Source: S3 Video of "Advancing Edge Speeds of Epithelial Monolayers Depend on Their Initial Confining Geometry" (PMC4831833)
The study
The authors grow epithelial cells (MCF7 breast cancer cells or MDCK cells) to confluence inside silicone (PDMS) stencils shaped as a circle, square or cross, on collagen I-coated plastic dishes. They peel the stencil off and film the cells, measuring motion by particle image velocimetry and cell tracking.

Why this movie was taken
It is one of a set showing MCF7 monolayers released from different shapes. This one shows one vertex (corner) of a square cluster, with no inhibitor mentioned. It is a single phase-contrast panel (10X objective), greyscale, with no fluorescent marker. At 00:00 the cell sheet fills the lower left and the area above and to the right is free of the sheet. The printed clock runs from 00:00 to 48:00 hrs after stencil removal. The caption gives 2 h 40 min between frames, but the file seems to hold more distinct frames than that, so the interval is unsure; images were acquired every 10 min. Scale bar 200 µm. The cyan text is a credit label.

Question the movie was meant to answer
How do the cells and the sheet's edge at a square corner behave over 48 h after the confinement is removed?

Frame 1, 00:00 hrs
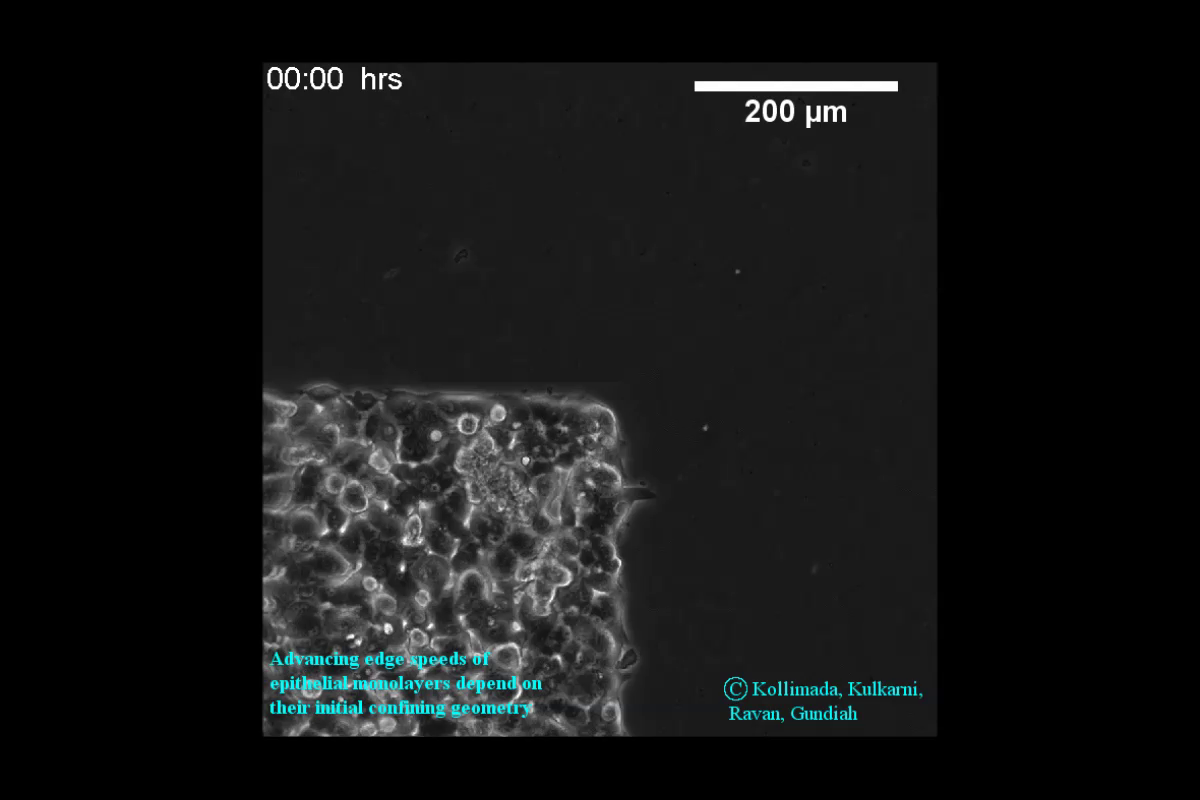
MCF7 cells are breast cancer cells that keep much of their epithelial character: E-cadherin junctions tie neighbours together through their actin cortices, while integrins grip the collagen I beneath. In a confluent sheet, crowding and contact on all sides generally suppress net migration. Removing the stencil gives border cells a free side, where epithelial cells typically build Rac- and Arp2/3-driven lamellipodia, pull on the substrate and transmit tension to the cells behind through their junctions. A corner adds a geometric question, because its cells have free space on two sides and fewer neighbours holding them back, so they might lead the advance or be restrained by tension along the margin.

At release, the sheet still holds the shape of its mould, with two nearly straight margins meeting at an only slightly rounded corner and bare collagen beyond. The cells are tightly packed, with small, thick, bright-rimmed bodies, as expected after growth against a wall. Round, refractile cells scattered over the sheet are probably in mitosis, dying or loosely attached; one frame cannot separate these. No broad lamellipodia are evident along the border. A thin spike on one side near the corner may be an early protrusion or material left by peeling, so migration has not visibly begun.

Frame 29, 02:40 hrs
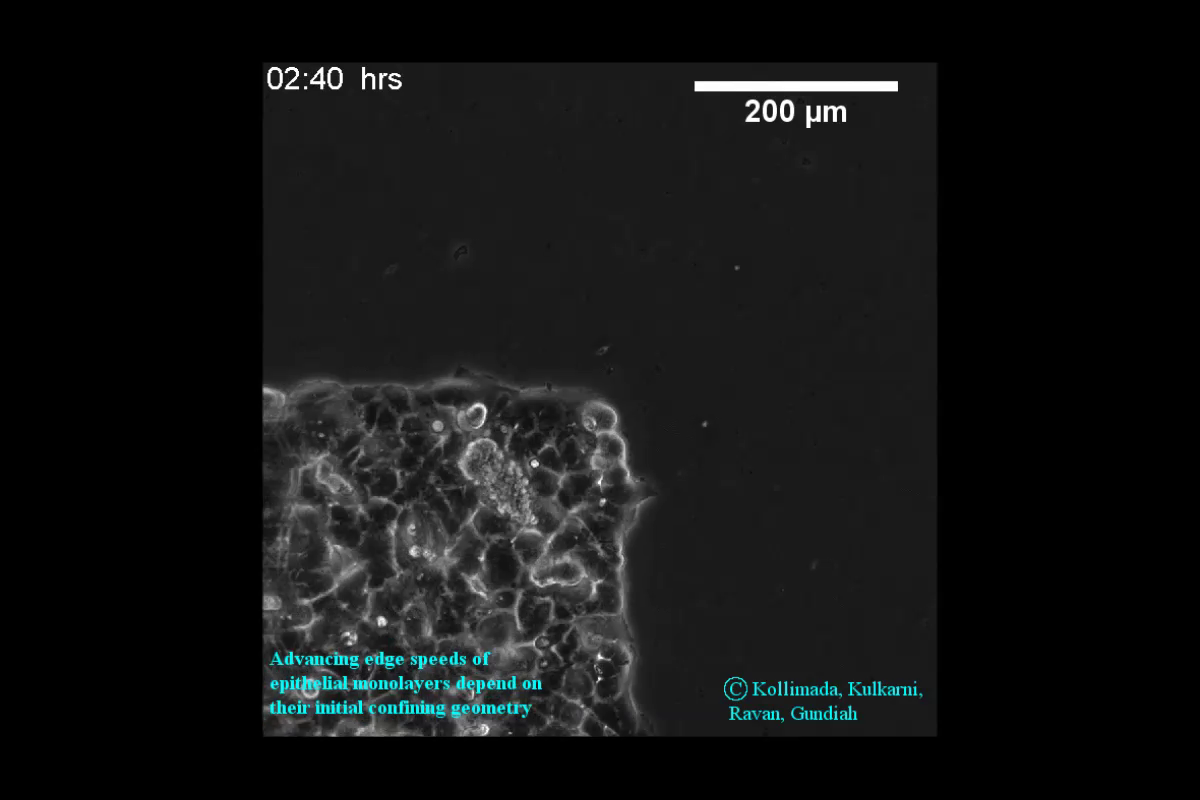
The sheet is relaxing and spreading before it has moved far. Interior cells now show sharper polygonal outlines, and many of the thick, bright-rimmed bodies seen at release are gone, as expected if crowded cells flatten and tighten against their neighbours, although a small focus change could contribute. Fewer round cells remain; they may have respread, finished dividing or detached, while a granular clump that persists near the corner is probably dying cells or debris.

Border cells have begun to probe the collagen. Parts of both margins carry thin, low-contrast fringes, probably early Rac-driven lamellipodia, and the sheet has gained only about 10 µm in places. On the side with the spike, the margin is now drawn out to a point with concave flanks, which suggests local adhesion and tension along the border, though the tip itself has hardly moved. The cells at the corner remain rounded and bright-rimmed without a broad lamellipodium, so the corner is not leading yet.

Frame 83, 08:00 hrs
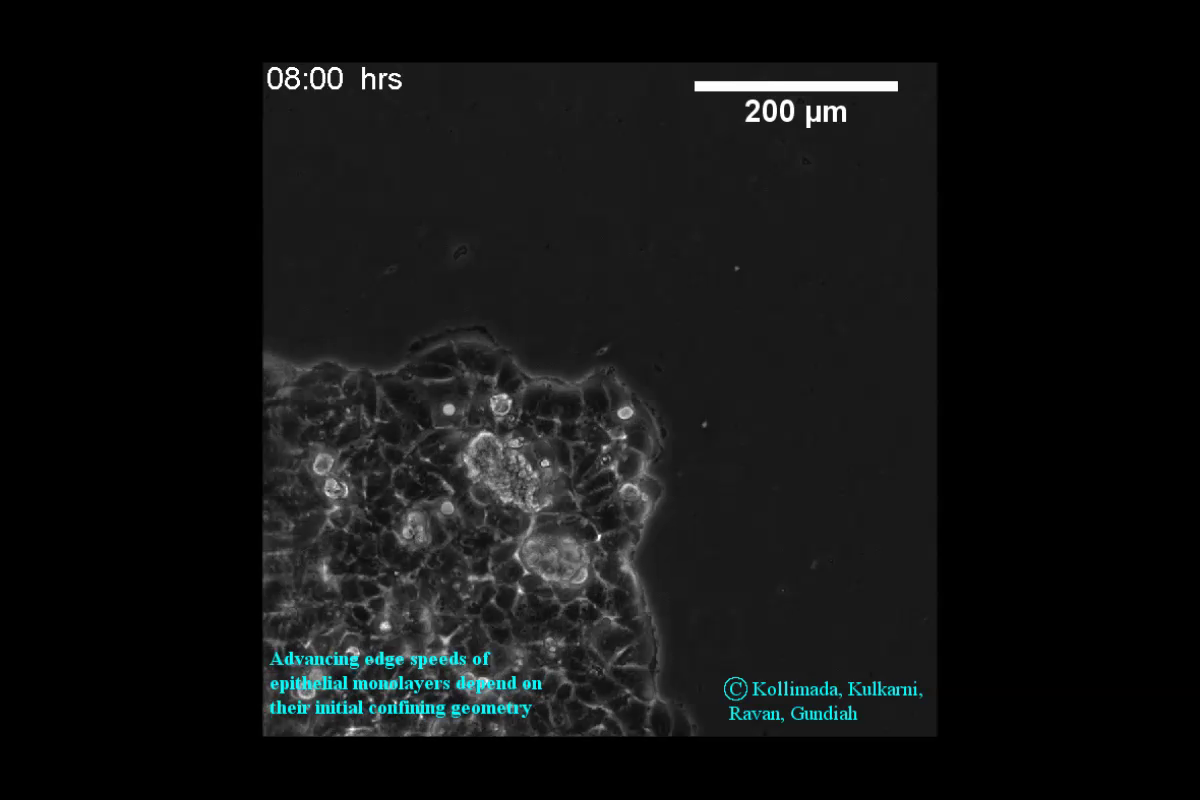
The margin has moved from probing to uneven migration, and the corner has now joined in. On the side without the spike, the early fringe grew into a broad, thin lamellipodium about 45 µm ahead of its 02:40 position, while the margin between it and the corner gained only about 10 µm. Cells behind this bulge are larger and elongated, so they are probably being pulled through their junctions by spreading border cells.

The corner switched later: a rounded, bright-rimmed cell still sat there at 05:20, but by 08:00 flattened cells with a thin curved lamella extend roughly 40 µm outward. Two free sides may favour this spreading, although the mid-margin bulge shows that a corner is not required. The old spike has hardly advanced as neighbouring cells catch up, so it was not a sustained leader.

Farther inside, a bright cell group rounded into lobes and then a compact mound, perhaps piled-up cells or a fluid-filled dome. The granular clump nearby barely moved, suggesting limited interior flow there.

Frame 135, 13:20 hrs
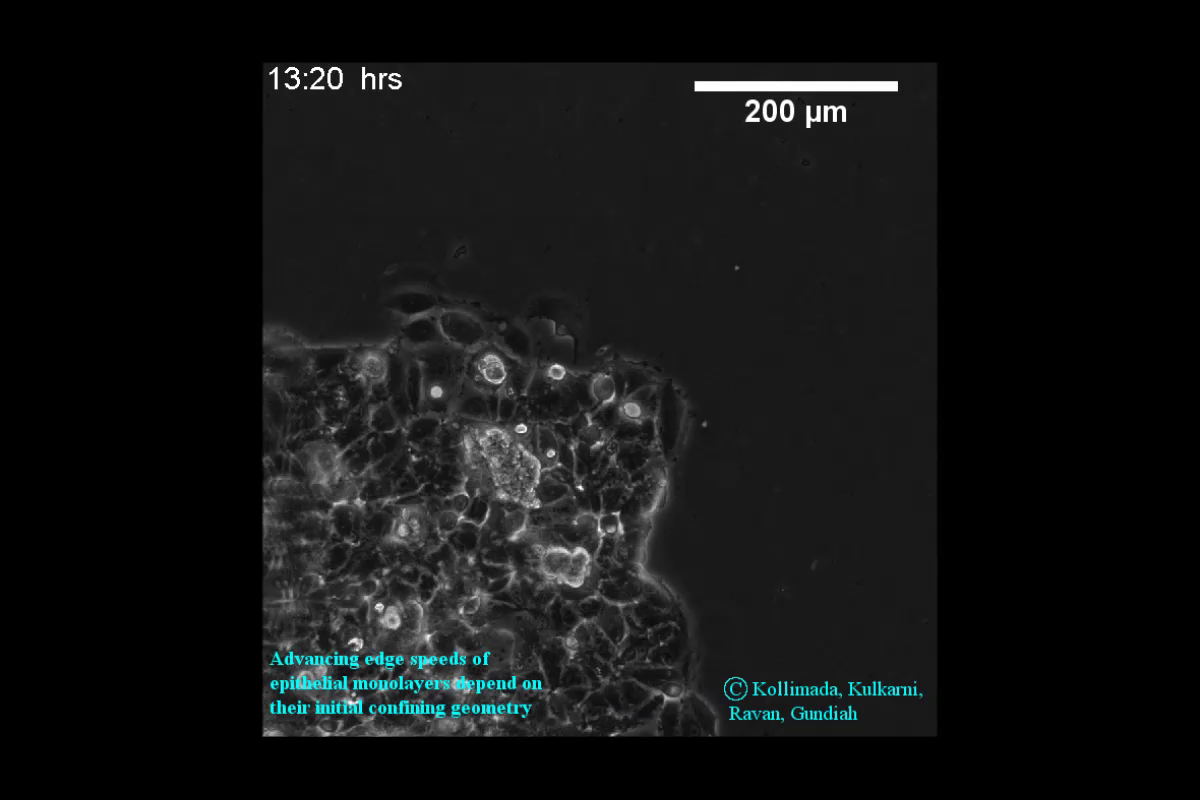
The sheet's border is now advancing at several separate places, and leadership is not confined to the corner. The older bulge has gained roughly 45 µm, with a thin lamella ahead of large, flattened cells that still touch one another. Between it and the corner, a lagging stretch stayed compact until 10:40; by 13:20 what looks like a single border cell, about 55 µm wide, has pushed a lamella about 60 µm or more beyond the old margin, though its faint front makes this approximate. Such a late burst by one cell suggests local activation of spreading more than steady pressure from behind.

The corner has gained about 30 µm. Its neighbouring margin remains notched, perhaps held by border tension, while the next stretch gained about 45 µm. The old spike has been absorbed as neighbours caught up.

Round cells near the bulge shifted about 20–35 µm outward, whereas the deeper granular clump barely moved, so forward motion still seems shallow. The mound shrank into sharply bounded, rounded lobes, consistent with compacting piled-up cells, although a collapsing dome remains possible.

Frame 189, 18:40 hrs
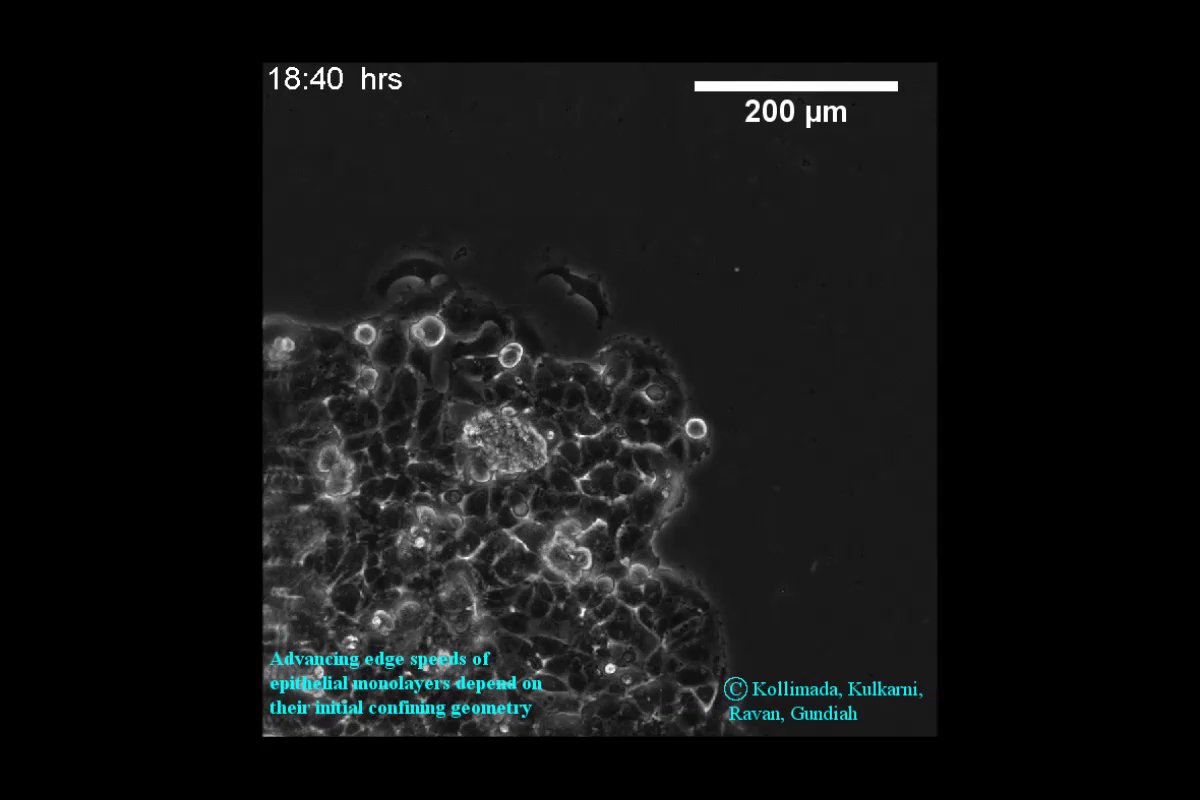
Individual border cells are now breaking away from the sheet instead of towing it. The cell behind the 13:20 burst crawled outward, stayed linked by a thin trailing tail at 16:00, then lost it and sits free as a crescent, roughly 50 µm or more from a margin that hardly advanced. Its traction probably exceeded its E-cadherin adhesion to neighbours. The bulge's front has gained little, and pale gaps behind its own crescent suggest another weakening attachment.

The corner, by contrast, advances cohesively as a broad rounded lobe, gaining about 20–30 µm, as does the next stretch along that side. The notch between them gained only about 10 µm and so deepened, perhaps held by border tension. A round cell newly at the corner's edge may be rounding for division or losing its grip; shape alone does not separate these.

Cells behind the bulge are elongated outward, and the granular clump has turned, rounded up and shifted about 20–25 µm outward, so motion may now reach deeper.

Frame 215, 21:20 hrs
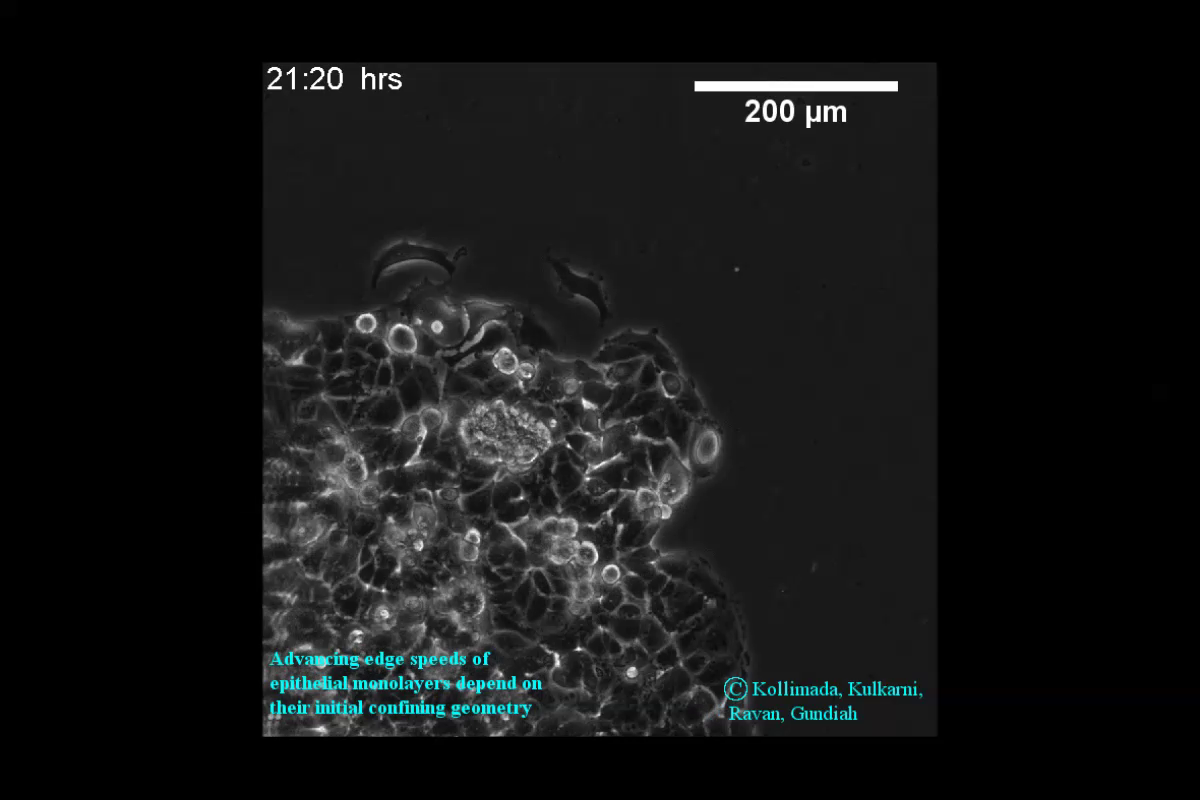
The sheet is losing its second leader on the bulge side, while the corner side keeps advancing as a joined front. The bulge's crescent cell moved only about 10–15 µm farther out, but the pale gaps behind it merged into one clear space, so its rear junctions have largely or wholly let go; a pointed process from the sheet still reaches toward it. Cells farther back that were stretched outward now look shorter and more polygonal, as expected if they relax once the pull is lost. The cell freed earlier narrowed into a spindle and barely moved, so detachment did not speed it up.

The corner lobe gained about 10 µm and the next stretch about 20–25 µm, while the notch stayed put and deepened, consistent with restraining tension. The round cell at the corner's edge is now larger and oval, either respreading or still dividing, with no clear daughters. Inside, the lobed mound is resolving into separate round cells, which favours a pile of cells over a fluid-filled dome.

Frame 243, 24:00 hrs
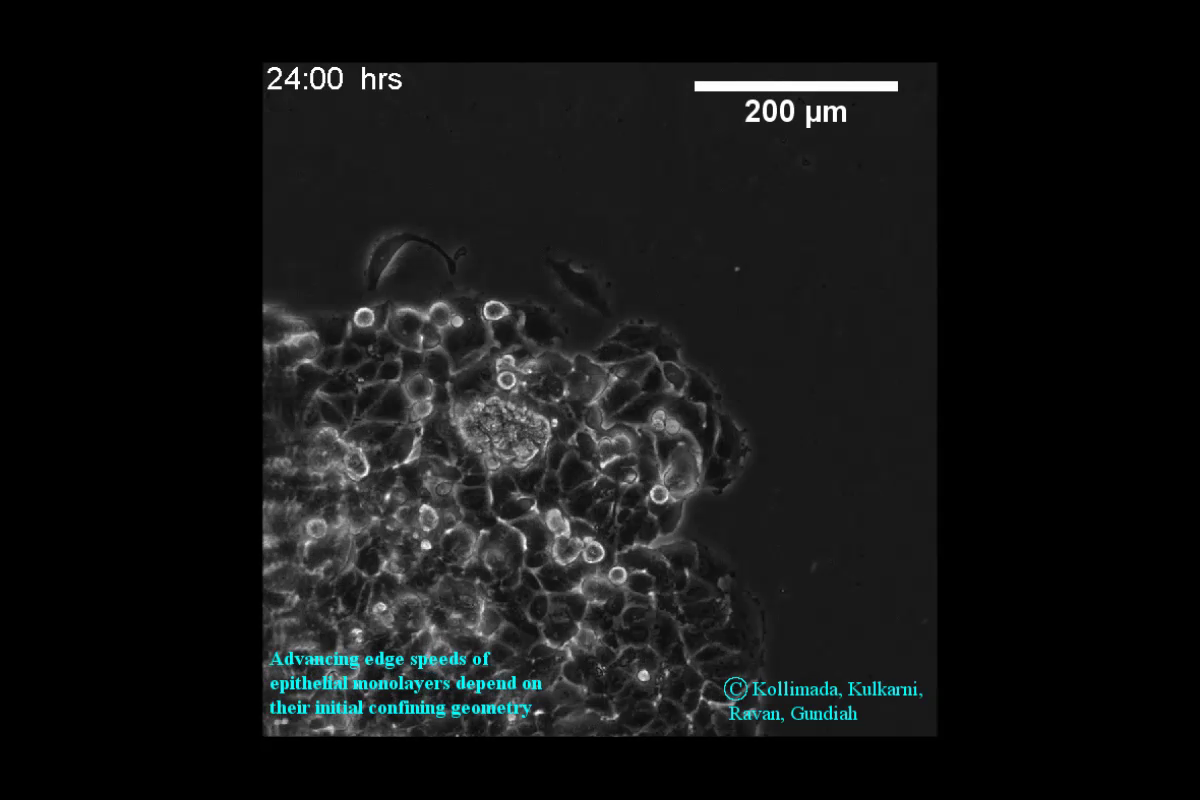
The sheet is mending its margin where it lost a leader, while the corner resumes cohesive spreading. Behind the detached crescent cell, the pointed process has gone and the slit-like gaps among border cells have closed, leaving a more continuous edge. Those cells probably drew back and re-formed contacts once the pull ended. The crescent cell has thinned into an arc with its body at one end, and the earlier escapee has flattened almost in place, so neither is travelling far alone.

At the corner, flattened cells with a thin fringe now occupy the former site of the large oval cell, and that flank has gained roughly 30 µm. Respreading fits, but no daughter pair can be traced, so division remains unproven. The neighbouring stretch gained about 15–20 µm, and the notch has begun to fill, perhaps as traction from both flanks overcomes its restraint. The granular clump barely moved, so flow reaching that depth remains weak.

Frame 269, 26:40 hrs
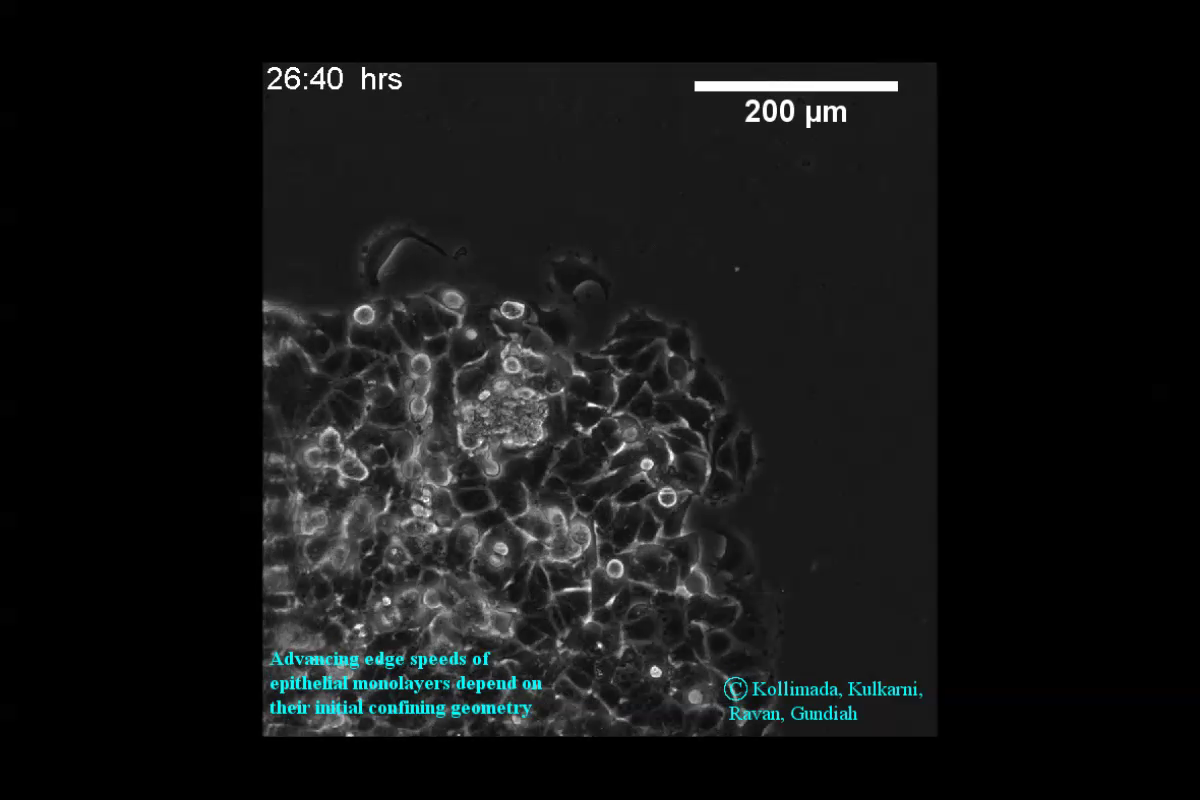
The corner is now stretching the tissue behind it more than it is gaining ground. Its outer border advanced only about 10 µm, but cells several rows back changed from polygonal or dome-like to thin and elongated, many pointing toward the corner. The large smooth, curved bodies behind the lobe have flattened or dispersed. Tension carried through junctions probably draws these rows out, although crowded cells spreading into newly available area would look similar.

The next stretch gained about 20 µm, and its thin lamella has extended along the notch, narrowing it from that flank while its inner end barely moved. Behind the bulge, the granular clump and a round cell beside it both shifted about 15 µm outward, so motion is reaching deeper there than at 24:00.

The detached cells are still active: the crescent has broadened its outer fringe, and the former spindle now has a thick body nearer the sheet and a flat lamella facing away. They look polarised outward, yet their net travel remains small.

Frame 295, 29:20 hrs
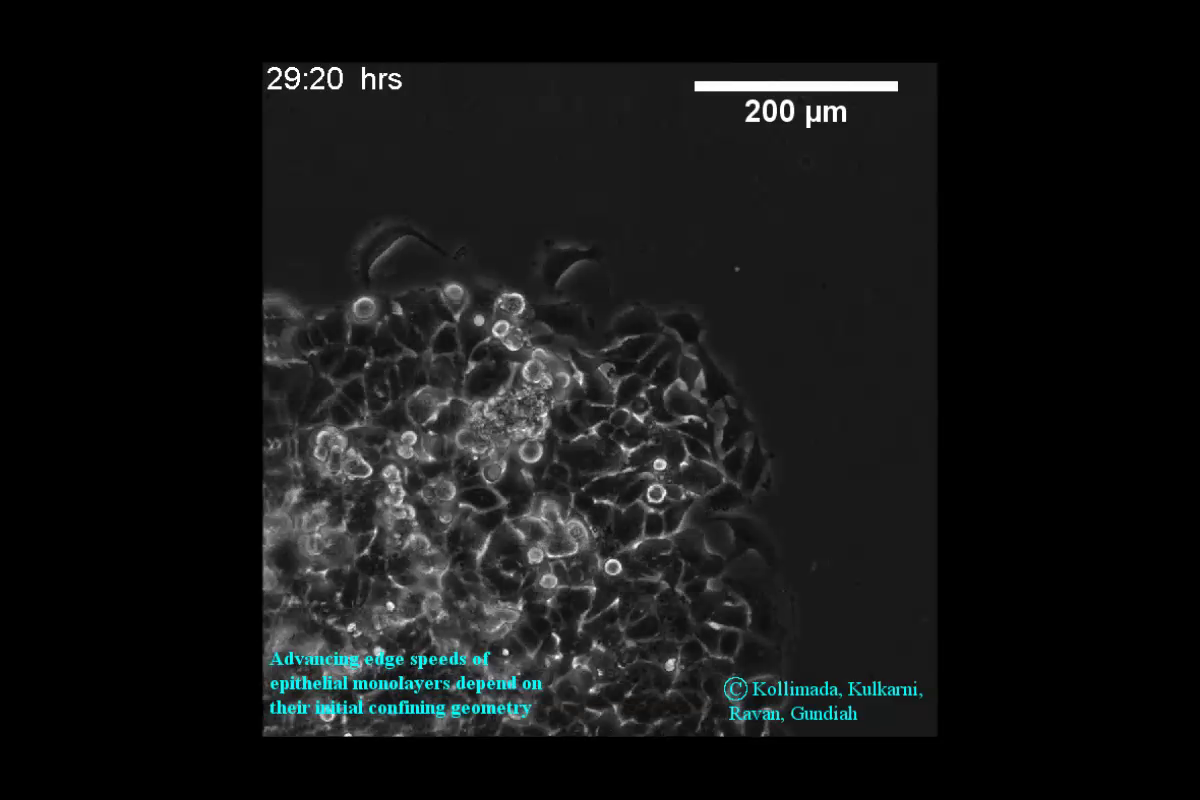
The sheet has merged its corner and the adjoining flank into one nearly continuous front. A thin lamella and flattened cells now occupy the notch, so its inner end, which barely moved before, has filled. Traction from both sides probably overcame the restraint there; if a contractile border cable existed, it was not strong enough to hold. The corner gained about 20 µm on this flank, the next stretch about 10–15 µm, and the side facing the escaped cells little, so the corner is rounding more than projecting. Cells behind the former notch are drawn out toward it, consistent with pull passed through junctions.

Deeper tissue is rearranging rather than flowing uniformly. The granular clump became looser and oblique, and the nearby column of piled cells gave way to flatter polygonal cells. Two round cells behind the corner moved about 10 µm in opposite directions, so they may be loosely attached and are poor markers of sheet flow. The escapee nearer the corner broadened into a crescent but advanced only about 10 µm.

